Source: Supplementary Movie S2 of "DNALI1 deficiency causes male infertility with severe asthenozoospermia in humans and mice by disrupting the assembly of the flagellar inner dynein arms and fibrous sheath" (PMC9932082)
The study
The authors ask what DNALI1, a light intermediate chain of the inner dynein arms of the axoneme, does in the sperm flagellum. They study an infertile man with a DNALI1 mutation and knockout mice made with CRISPR/Cas9 (exons 3-5 of Dnali1 deleted).

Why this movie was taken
It belongs to the computer-assisted sperm analysis (CASA) of the mice. It shows sperm from Dnali1-/- males; a companion movie shows Dnali1+/+ sperm. Sperm were released from the cauda epididymis into human tubal fluid medium with 10% FBS at 37 °C for 5 min, diluted, and a 10 µl sample was analysed. Single panel, greyscale, bright objects on a dark background, no fluorescent marker described. The blue frame, the red and yellow marks, the short blue lines and the Hamilton Thorne logo are an overlay, apparently from the analysis program; the paper does not explain the colours or identify the many small bright particles. 30 frames; frame interval and scale are not stated.

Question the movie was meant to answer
What is the motility of sperm from mice lacking Dnali1?

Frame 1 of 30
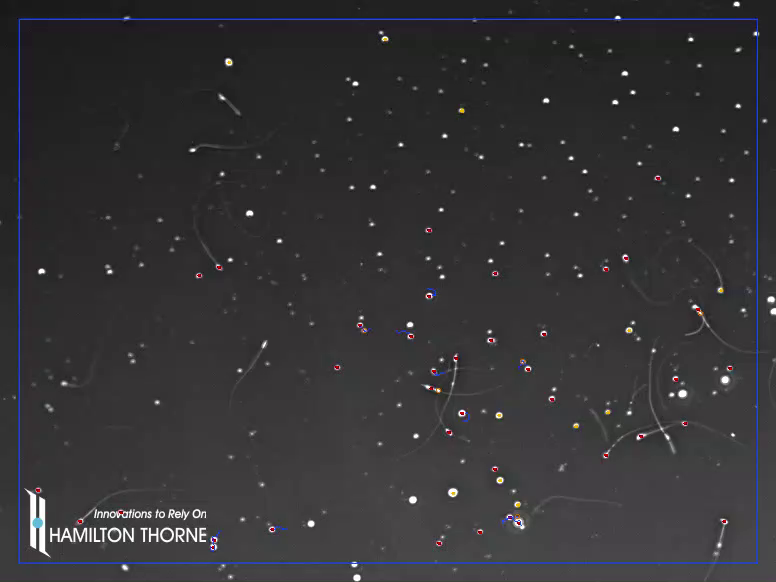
These are mouse sperm freed from the cauda epididymis, where sperm are stored with the capacity to swim but are normally quiescent until released into medium. Each has a compact head carrying the nucleus, a midpiece wrapped in mitochondria, and a long tail built around the 9+2 axoneme. In a normal tail, dynein arms use ATP to slide neighbouring doublet microtubules; because sliding is restrained and switches between sides, it becomes a travelling bend that pushes the cell forward. Outer arms mainly supply power and beat frequency, while inner arms, which include DNALI1, largely shape the bend. The experiment asks whether tails lacking DNALI1 can still turn sliding into propulsion.

The Dnali1-/- males have made sperm with heads and long tails, so loss of the protein has not prevented flagella from being assembled, although axonemal structure cannot be resolved here. Most visible tails rest in shallow arcs, some nearly straight, and several lie across one another, including a group of at least three sperm near the centre. One frame cannot tell a paused beat from paralysis. The program's short lines sit mostly on small round particles with no visible tail, possibly debris or droplets shed from sperm. They are unlikely to be swimming paths: in the companion Dnali1+/+ movie, the paths of swimming heads are drawn whole from the first frame, in a different style that is absent here.

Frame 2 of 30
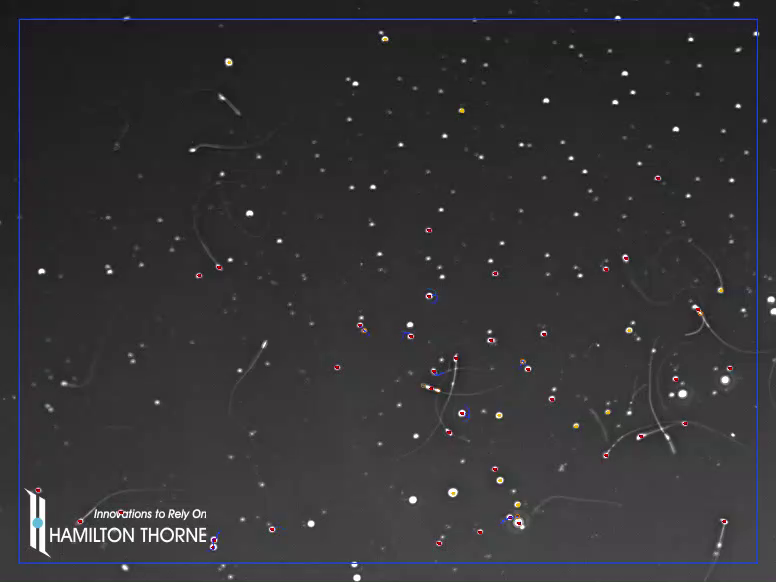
The mutant sperm did not visibly swim or beat over this step. Their heads stay in place, and the tails keep the same bends, including the crossing tails near the centre and the long arcs toward the edges. Even an anchored sperm with active dynein should sweep its tail, so unchanged curvature fits axonemes in which sliding is not being turned into a travelling bend.

One step alone is weak evidence for paralysis, because the interval is not stated and a slow or feeble beat could look frozen. The Dnali1+/+ movie supplies a rough clock: if it was exported at the same rate, vigorous wild-type tails already change shape between its first two frames, so beating of that strength should have shown here.

The program's short lines change shape beside particles that stay put, so they are not sperm propulsion. Whether these bends ever reverse will be the more telling test.

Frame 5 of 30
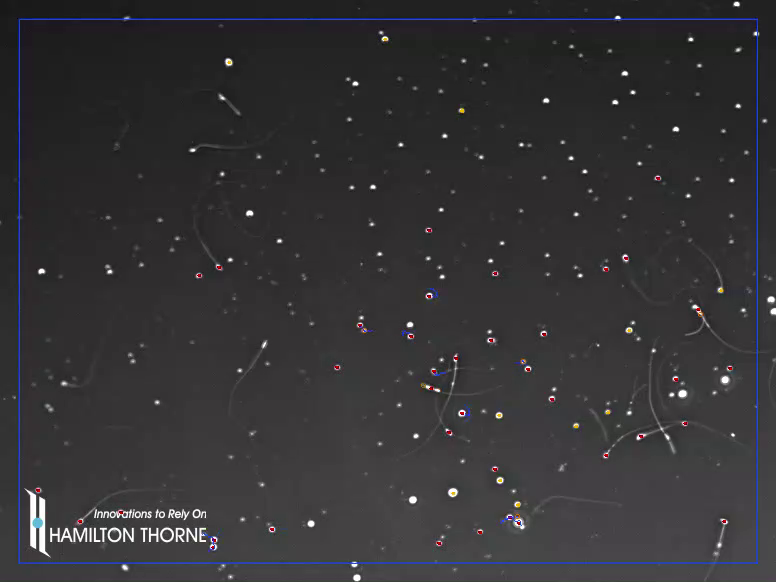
The mutant sperm still neither advance nor beat: through four consecutive frames every head holds its place, and the tails keep their bends, including the S-shaped tail of the isolated sperm and the crossing tails near the centre. This strengthens the case for immobility. Active tails would be caught at differing stages of their beats, and chance matching of frame rate to beat frequency is unlikely to freeze a dozen independent cells at once. A very short total interval is not a good alternative either, if the two movies share a frame rate: over the same four frames, a fast-beating Dnali1+/+ tail completes about half a beat.

Sticking to the glass could explain stationary heads, but a free tail should still sweep. One Dnali1+/+ sperm shows this directly, beating its tail while its head is held against other cells. The shared stillness therefore probably lies in the axoneme, its control or its ATP supply; these images cannot separate those causes or show that loss of DNALI1 acts directly on the dynein arms.

The program's marks jump along one unmoving sperm near the centre, and its short lines change beside stationary particles, so neither reports a beat.

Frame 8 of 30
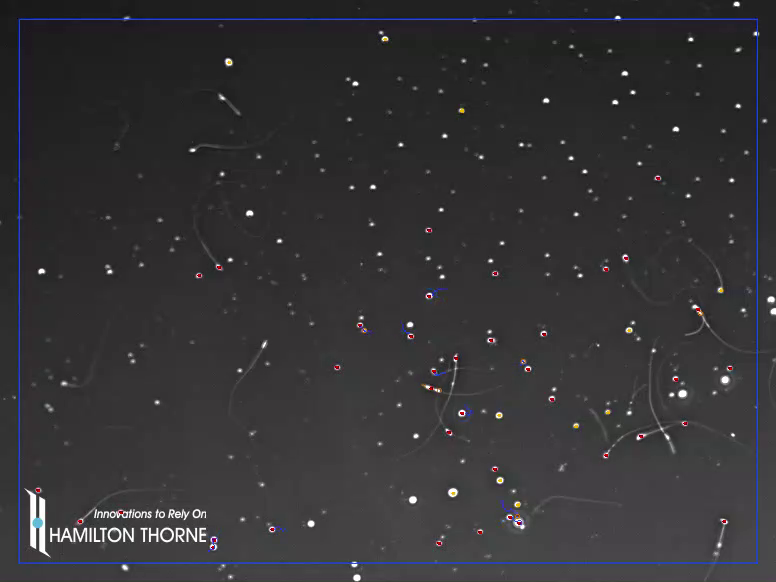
The mutant sperm show no swimming or flagellar beating through frame 8. The crossing tails near the centre, the S-shaped tail and the crowded cells on the right keep their curvature, and no midpiece flexes or head rocks. Feeble beating often survives as a twitch near the head in other sperm with axonemal defects, but none is visible here. If the frame rate matches the Dnali1+/+ movie, one of its fast-beating tails would have gone through nearly a whole beat by now.

The small particles and faint tail tips do not visibly jitter either. This does not weaken the reading: in the Dnali1+/+ movie many specks and several sperm also hold still while their neighbours beat, so settled or large particles simply move too little to see over a few beats. The lengthening and turning program lines have no matching cell movement.

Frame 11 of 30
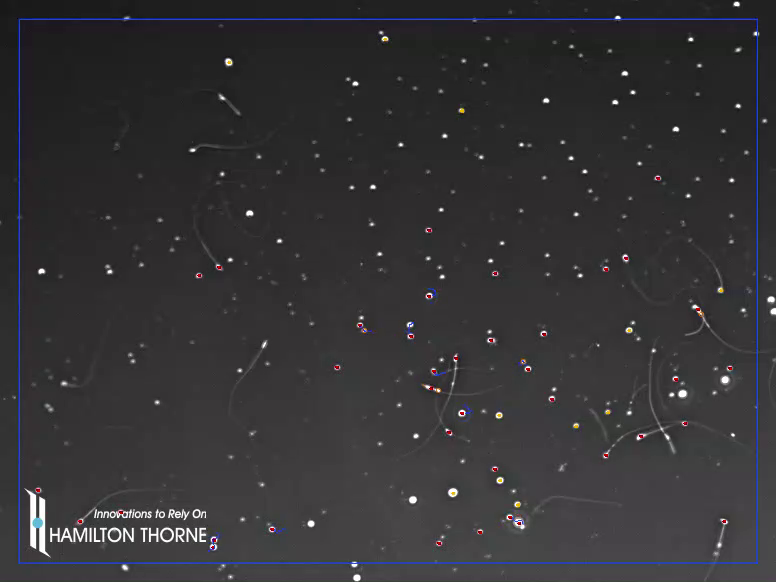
The mutant sperm again neither swim nor beat between frames 8 and 11. The crossing cells near the centre, the gently S-shaped tail of the isolated sperm and the overlapping cells at the right keep the same heads, midpieces and bends, so there is still no sign that dynein-driven sliding is becoming a travelling wave.

The held shapes differ from cell to cell, from nearly straight to broadly arced, rather than sharing one posture. Curvature alone therefore does not show active force: a passive tail can rest bent, and sperm of other species abruptly deprived of ATP can lock in a bent rigor state. These frames cannot tell those states apart.

The program's lines swing around stationary particles without any flexing of a cell beneath them, and one now reaches from a particle to its upper neighbour. A few small specks have shifted by a fraction of a micrometre, too little to see by eye, while the sperm have not. That fits slight settling or thermal drift and suggests the images are successive, so this stretch adds modestly to the case for paralysis.

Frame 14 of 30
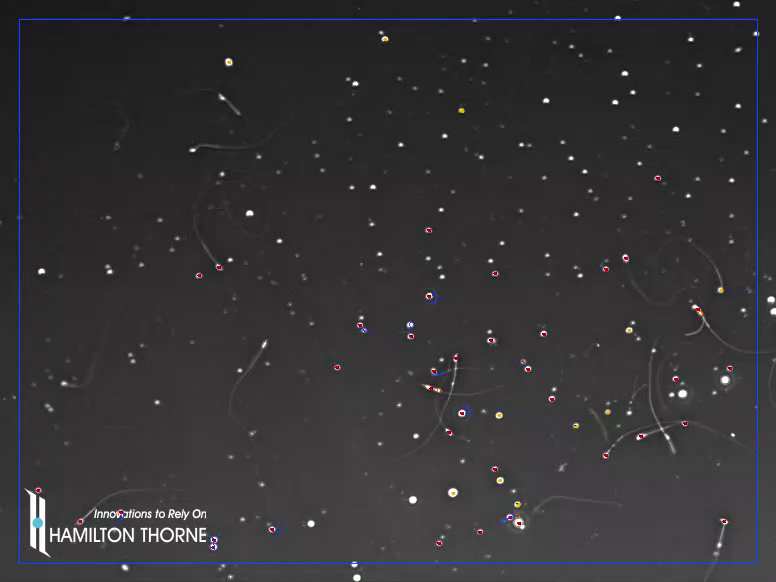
The mutant sperm remain still through frame 14. The crossing central cells, the isolated S-shaped tail and the overlapping cells at the right keep the same head positions and bends, with no twitch at the midpiece. If the frame rate matches the Dnali1+/+ movie, a fast wild-type tail would have finished about one and a half beats.

Delayed activation is an unlikely explanation. In other work, bicarbonate in the medium drives cAMP synthesis and protein kinase A activity and raises the beat frequency of mouse sperm (PMC6679001), and these cells had 5 minutes at 37 °C; Dnali1+/+ sperm in the companion movie are already beating vigorously. The block therefore probably lies downstream of release, in the axoneme's response or its energy supply. Dead cells would look the same, and nothing here reports viability.

The program's lines swing or vanish and return beside fixed particles. They do not resemble the persistent paths it draws for swimming Dnali1+/+ heads, so they should not be read as motility it has scored.

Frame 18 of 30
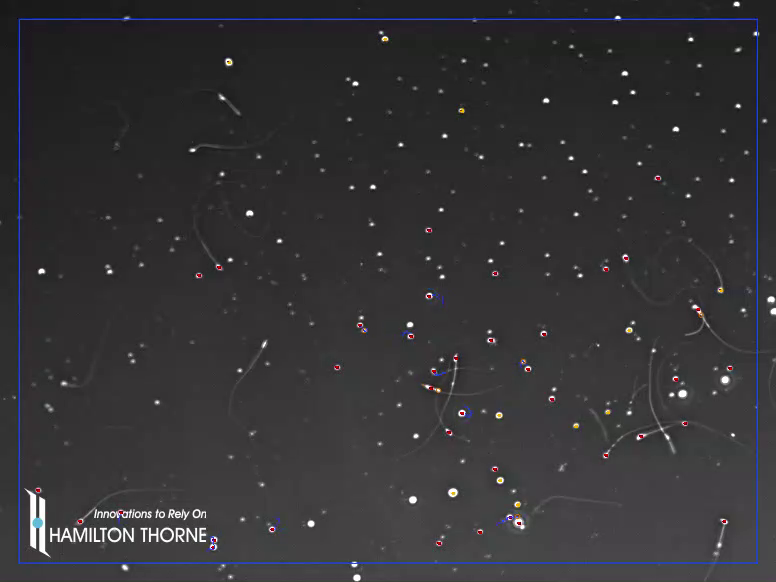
The mutant sperm again neither advance nor bend their tails between frames 14 and 18. The crossing central tails, the S-shaped tail and the overlapping cells at the right hold their shapes, and no tail is nudged where it crosses another, as might happen if one of a touching pair were beating.

Complete stillness would be a severe outcome. In Chlamydomonas, the related light chain p28 is associated with three inner-arm dyneins, a, c and d (PMC7444499), and cells lacking it still swim, slowly, because outer arms and the remaining inner arms keep bending the axoneme. If these mouse tails are truly paralysed, DNALI1 loss probably disturbs more than that subset, or mouse sperm depend on it more heavily. In another mouse line lacking DNALI1 in male germ cells, almost all sperm were immotile and had abnormal tails, which fits a role in building the flagellum as well as in beating (PMC10185345). Dead cells remain possible.

One sperm head to the left of the central group, and an occasional small speck, creep by about a quarter of a micrometre in different directions while their neighbours stay fixed. This slow one-way creep is not a beat, but it suggests that the images do advance.

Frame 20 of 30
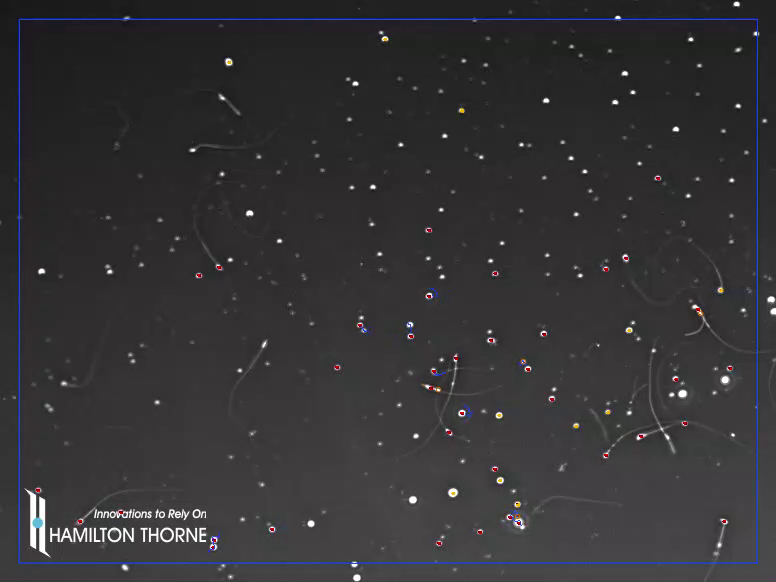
The mutant sperm show no swimming or tail bending between frames 18 and 20. The crossing central cells, the isolated S-shaped tail and the overlapping cells at the right keep their head positions and curvature from midpiece to visible tail tip, so no bend starts near the head or travels along a flagellum. This again fits axonemes that are not turning dynein-driven sliding into a wave. The cause, whether faulty inner arms, lack of ATP or cell death, remains open.

Two frames are only about a quarter of a fast Dnali1+/+ beat if the frame rates match, so this step by itself adds little; its weight comes from repeating the stillness of all the frames before it. Above the central sperm, a program line again reaches from one particle to its upper neighbour, as it did at frames 11 and 14, while neither particle moves. A line that comes and goes in this way is not the displacement of a cell.

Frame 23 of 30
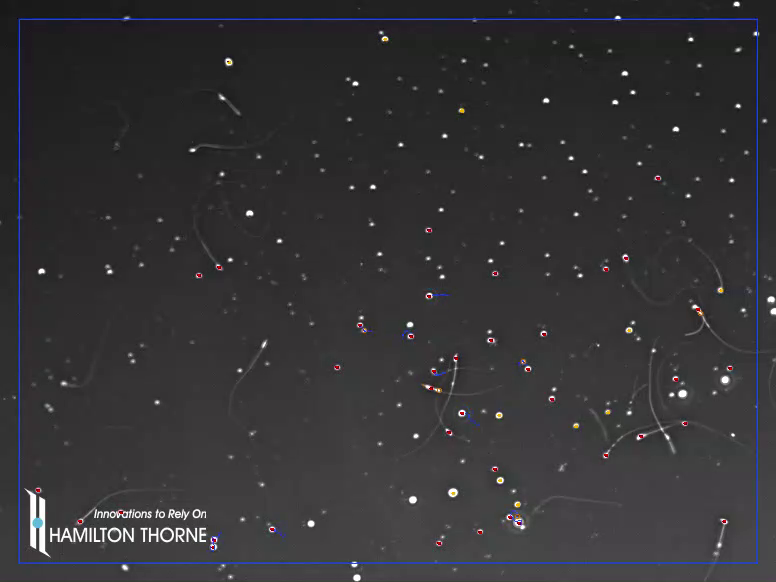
The mutant sperm still neither swim nor bend their tails through frame 23. Among the crossing central cells, heads and midpieces stay put and each tail keeps its arc, and the S-shaped and overlapping cells are equally unchanged, so no flagellum shows a propagating bend. If this stillness is real and lasting, it would matter for fertility: in other work, mouse sperm need vigorous motility to pass the uterotubal junction and penetrate the egg's coat, so a normal-looking tail without a beat would probably not suffice. An independently made Dnali1-mutant mouse is indeed infertile with reduced sperm motility, and its males fathered pups when sperm were injected into eggs (PMC10666298), which bypasses swimming. Death or ATP depletion would look the same here.

The program's lines swing widely while the particles at their base stay fixed; one returns to a particle that had lost it, and the line that joined two particles at frame 20 now bends aside from the lower one. These lines record no visible propulsion or flagellar beat.

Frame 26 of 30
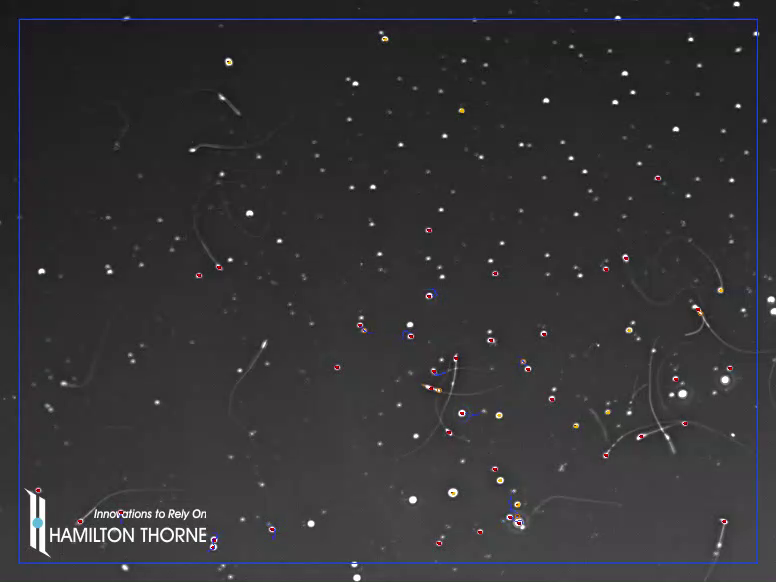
The mutant sperm still neither swim nor bend: the crossing central cells, the S-shaped tail and the overlapping cells at the right hold their shapes through frame 26, consistent with axonemes that are not producing a wave. The Dnali1+/+ movie gives a better clock than a guessed frame rate. There, a sperm held by its head swings its tail once about every 8 frames, and slower swimmers take roughly twice as long, so at a shared frame rate one and a half to three wild-type beats have now gone by. Sperm of that vigour would have swept these tails through several positions, which makes paralysis easier to believe. The time in seconds remains unknown.

The program's lines are probably attempts to find tails: they redraw their whole shape while anchored to fixed particles, whereas a recorded path should keep its past. Two now reach toward neighbouring specks. The steadiest one lies along a real, faint tail beside the central sperm, and it does not swing, so it agrees with the other tails that nothing is beating.

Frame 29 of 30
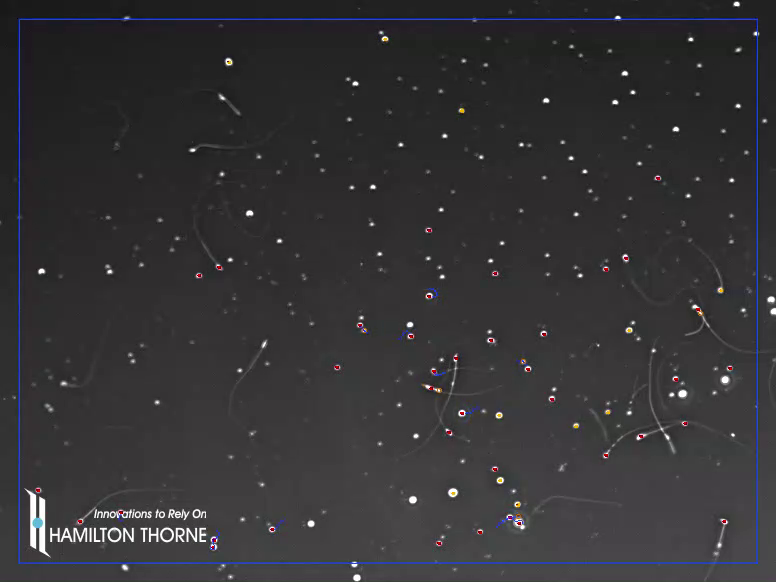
The mutant sperm end this stretch as they began, with no swimming and no bend passing along any tail. The crossing central cells, the S-shaped tail and the overlapping cells at the right keep their heads, midpieces and curvature. Across the movie, then, cells lacking DNALI1 carry long flagella but show no detectable beating in this field, whereas most sperm in the Dnali1+/+ movie beat within the same number of frames. This fits a role for DNALI1 in making the axoneme beat more than in building a tail of roughly normal length, though inner-arm loss, wider axonemal damage, low ATP and cell death would look alike. Some Dnali1+/+ sperm are also motionless, so stillness is not peculiar to the mutant; what differs is that no mutant cell here is seen beating. A viability stain and demembranated sperm given ATP could help separate the causes.

The program's lines curl around the halo of a stationary particle beside the central cells, then extend outward again. This fits a tail-finding routine following faint optical edges; most real tails carry no line, but the one line that does lie on a tail stays put.

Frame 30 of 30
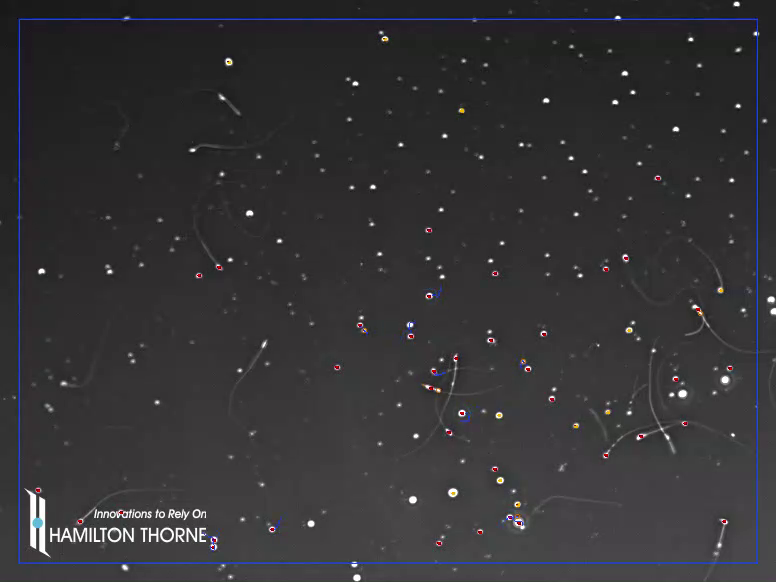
The mutant sperm finish the movie without swimming or beating: in this last step the crossing central cells, the S-shaped tail and the overlapping cells at the right keep their heads, midpieces and bends. A normally beating tail sweeps through a wide arc, and at the frame rate of the Dnali1+/+ movie the recording would span roughly two to four wild-type beats, so vigorous motility would have been hard to miss. The most any clearly imaged head has moved since frame 1 is about half a micrometre, as a slow one-way creep. A faint tremor at a dim tail tip is less safely excluded, because remnants of earlier program lines linger, suggesting that video compression carries over old image detail.

The result is therefore best stated as no visible propulsion or bending in at least fifteen cells, consistent with axonemes that cannot turn dynein-driven sliding into a wave. This does not establish that every mutant sperm is paralysed, or why. The program's lines again redraw around fixed particles, one reaching into its neighbour, so they still do not report cell movement.

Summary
A mouse sperm swims when axonemal dyneins use ATP to slide neighbouring microtubule doublets, and restrained, alternating sliding becomes a bend travelling along the tail. Outer arms mainly supply power and beat frequency; inner arms, which include DNALI1, largely shape the bend. In this field, Dnali1-/- sperm carry heads and long tails, but from frame 1 to frame 30 none swims or beats. The crossing central cells and the overlapping cells at the right keep their heads, midpieces and curvature throughout, with no bend starting near a head. The largest movement measured in a clearly imaged head is a slow creep of about half a micrometre (taking a tail as about 120 µm). In the companion Dnali1+/+ movie most sperm beat: one held by its head swings its tail about every 8 frames and others take up to about twice as long, so 30 frames at a shared rate would cover roughly two to four beats. Some dim outer tails look slightly more complete later, probably because video compression gradually restores faint detail, so slight movement there is not excluded. The program's lines redraw around fixed particles and do not report swimming; none of the swimming paths drawn on Dnali1+/+ sperm appears here. Elapsed time in seconds is unknown.

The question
At least fifteen Dnali1-/- sperm show no progressive swimming and no tail bends in any frame, while the same number of frames from Dnali1+/+ sperm shows wide, repeated beating in most cells. The movie therefore clearly supports absent or nearly absent motility in this field. It cannot give a motile percentage for the mice, exclude very slow or weak beating, or show why the cells are still. The comparison assumes that both movies were exported at the same rate, which is not stated. Small specks and two heads creep independently, which suggests that the images do advance. Viability is untested, and some Dnali1+/+ sperm are motionless too. A direct effect on inner arms is plausible but unproven: in other work, one Dnali1-mutant mouse kept visible inner arms despite reduced motility (PMC10666298), an infertile man with a DNALI1 mutation had inner-arm defects (PMC9885801), and germ-cell deletion in mice gave almost entirely immotile sperm with abnormal tails (PMC10185345).

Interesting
First, resting tails range from nearly straight to strongly arced. I am confident of the variety, but not its cause: dyneins might be locked in different states, or tails might rest passively bent. Adding ATP to demembranated sperm, with and without a dynein inhibitor, would help separate these.

Second, a sperm near the lower right has bright spots roughly 25 to 35 µm behind the front of its head, near where the midpiece ends. They could be a retained cytoplasmic droplet. Dnali1+/+ sperm, including one that beats strongly, carry a similar spot near the same place, so it is not peculiar to the mutant and does not by itself stop a tail. My confidence that it is a droplet is moderate; phase contrast and counts in both genotypes would test it.

Third, small round particles far outnumber sperm, and are about twice as common here as in the Dnali1+/+ field. The program marks many of them. They may be shed droplets, germ-cell remnants or medium contaminants; one field of each genotype cannot say whether the mutation produces them, but counting them as cells would distort CASA percentages. DNA staining, a medium-only control and manual recounting would show what they are and how much they matter.

